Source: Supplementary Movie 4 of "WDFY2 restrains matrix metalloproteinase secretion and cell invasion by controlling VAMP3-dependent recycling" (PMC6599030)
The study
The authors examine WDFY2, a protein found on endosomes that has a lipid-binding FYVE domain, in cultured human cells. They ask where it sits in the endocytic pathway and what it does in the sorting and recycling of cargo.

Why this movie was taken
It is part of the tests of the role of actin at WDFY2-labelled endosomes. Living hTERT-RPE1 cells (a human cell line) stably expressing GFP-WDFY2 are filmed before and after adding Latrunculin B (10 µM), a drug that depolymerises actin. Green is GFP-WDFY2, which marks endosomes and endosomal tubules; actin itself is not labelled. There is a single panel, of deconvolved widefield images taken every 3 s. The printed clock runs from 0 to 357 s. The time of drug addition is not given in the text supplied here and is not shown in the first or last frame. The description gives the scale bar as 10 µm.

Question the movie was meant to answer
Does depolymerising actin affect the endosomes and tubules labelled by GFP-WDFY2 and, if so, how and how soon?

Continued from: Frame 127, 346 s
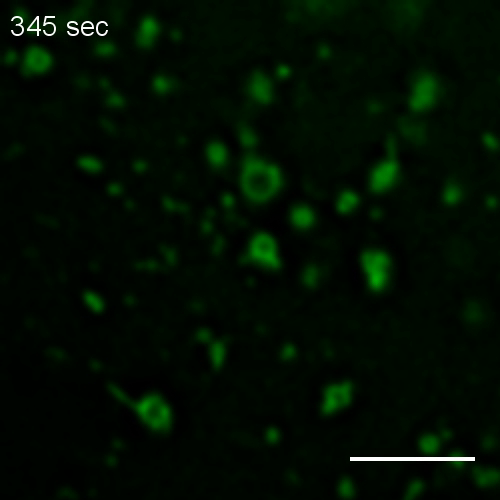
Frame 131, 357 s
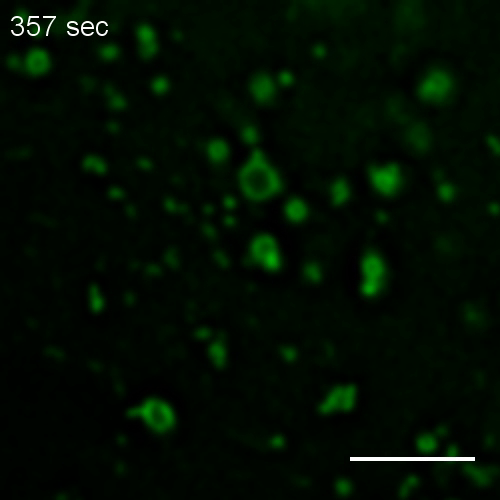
The endosomes end the movie as they began it, cutting or taking back some WDFY2-coated tubules while starting others, at least 285–297 s into latrunculin. The lower ringed endosome keeps its 3 µm tubule through 348 s. The tubule shortens by 351 s and bends at 354 s as its outer half dims, and by 357 s a stub of about 1 µm faces a separate faint streak lying where that outer half had been. This favours breakage over simple retraction, though a connection too thin to see is possible. The formerly arched endosome shortens its tubule over about 6 s and ends with two blunt horns, without a clear carrier.

The largest vacuole draws into a teardrop toward a small endosome, almost meeting it at 351 s. The point outlasts their separation, so contact was brief.

Across the movie, vacuole size, membrane-bound WDFY2, tubulation and probable scission all survive the drug. The longest clearly attached tubules, about 5–8 µm from the body's centre, appear only after latrunculin, which suggests that actin restrains tubule length. A 57 s baseline, with one persistent tail and a faint 4–5 µm streak, is too short to prove it. The largest vacuole also never regains the bright bud it carried early on, although another endosome does form a bright domain late.

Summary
GFP-WDFY2 coats the limiting membranes of endosomes, probably through PI3P binding, and follows the processes drawn from them. Before latrunculin (0–57 s), endosomes extended and retracted mostly short processes while bright domains moved around their vacuoles. One ringed endosome kept a faint tail, its tip 2.4–3 µm from the body's centre, for all 57 s, and a dim body stretched to 4–5 µm at 48–54 s. Clear scission was not seen, although puncta left near some tips.

Filming paused at the drug card: the endosomes rearranged more across it than over the whole baseline, so clock times give only a minimum exposure. Afterwards, coats, open lumens and vacuole size (the largest about 3.2 µm throughout) were retained, with rims about 20% dimmer. The largest vacuole lost its bright WDFY2 bud between about 100 and 130 s. From 174 to 192 s one endosome drew out a tubule reaching 5–6 µm from its centre, which separated by about 207 s. The freed piece seemed to divide by 222 s, and one part went back to its parent by 243 s. Another tubule reached about 8 µm at 243 s and broke by 246 s, leaving a stump that recoiled. A thinner tubule reached nearly 6 µm between 279 and 294 s before breaking up. At 357 s short processes were still forming, breaking and retracting.

Endosomes moved at up to 0.9 µm/s, so microtubule motors probably supplied the pull against membrane tension, with scission or retraction ending each episode.

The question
Partly. Latrunculin did not visibly strip WDFY2 from membranes, collapse or swell the largest endosome, or abolish tubulation or probable scission. The longest clearly attached tubules appeared only after the drug, at 180–201, 234–243 and 279–294 s, so at least 2–4 min after addition; the true onset cannot be read because the pause is uncounted. This suggests that actin limits how far tubules extend, or speeds cutting, as reported when WASH or branched actin is impaired and motors keep pulling (PMC8047104). Persistence is weaker evidence, since an untreated tail lasted at least 57 s, and breaks at 204–207 and 243–246 s show that cutting still occurs. The effect was episodic. One cell, a short baseline, the faint pre-drug streak, no vehicle control and unlabelled actin prevent a firm conclusion. Enlargement reported after 10 min of latrunculin A in other cells (PMC3380866) could also come later than this movie.

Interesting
1. The largest vacuole carried a mobile bright bud, about twice as bright as its rim, before the drug and until about 100 s, then kept a nearly even rim (about 1.25 times) to the end. In an untreated cell of the same study, coronin rides on such a bud as it moves around the vacuole (Supplementary Movie 3), so branched actin may hold the WDFY2 domain together. Confidence in the change is high but in the cause low, because this is one vacuole and another formed a bright patch at 300–315 s. Imaging actin and WDFY2 together through drug addition and washout, with a vehicle control, would test it.

2. Endosomes pressed together, appeared bridged, then parted intact (138–174 s and 243–255 s), whereas a severed tubule piece rejoined its parent and stayed (231–243 s). Contact may therefore be reversible tethering or lead to fusion, depending on the partner. Confidence is moderate, because bridges lie near the resolution limit. Separately loaded lumenal dyes would reveal content mixing, and correlative electron microscopy would reveal necks.

3. Tubules broke while strongly stretched, and parents then rounded up or stumps recoiled (204–210 s and 246 s onward). Motor tension, proposed to aid scission in other work (PMC4021352), may do so when actin is weakened. Confidence is low to moderate, because focus changes could mimic breaks. Pair latrunculin with motor or dynamin inhibition, image actin, and compare tubule lifetimes and breakage lengths.

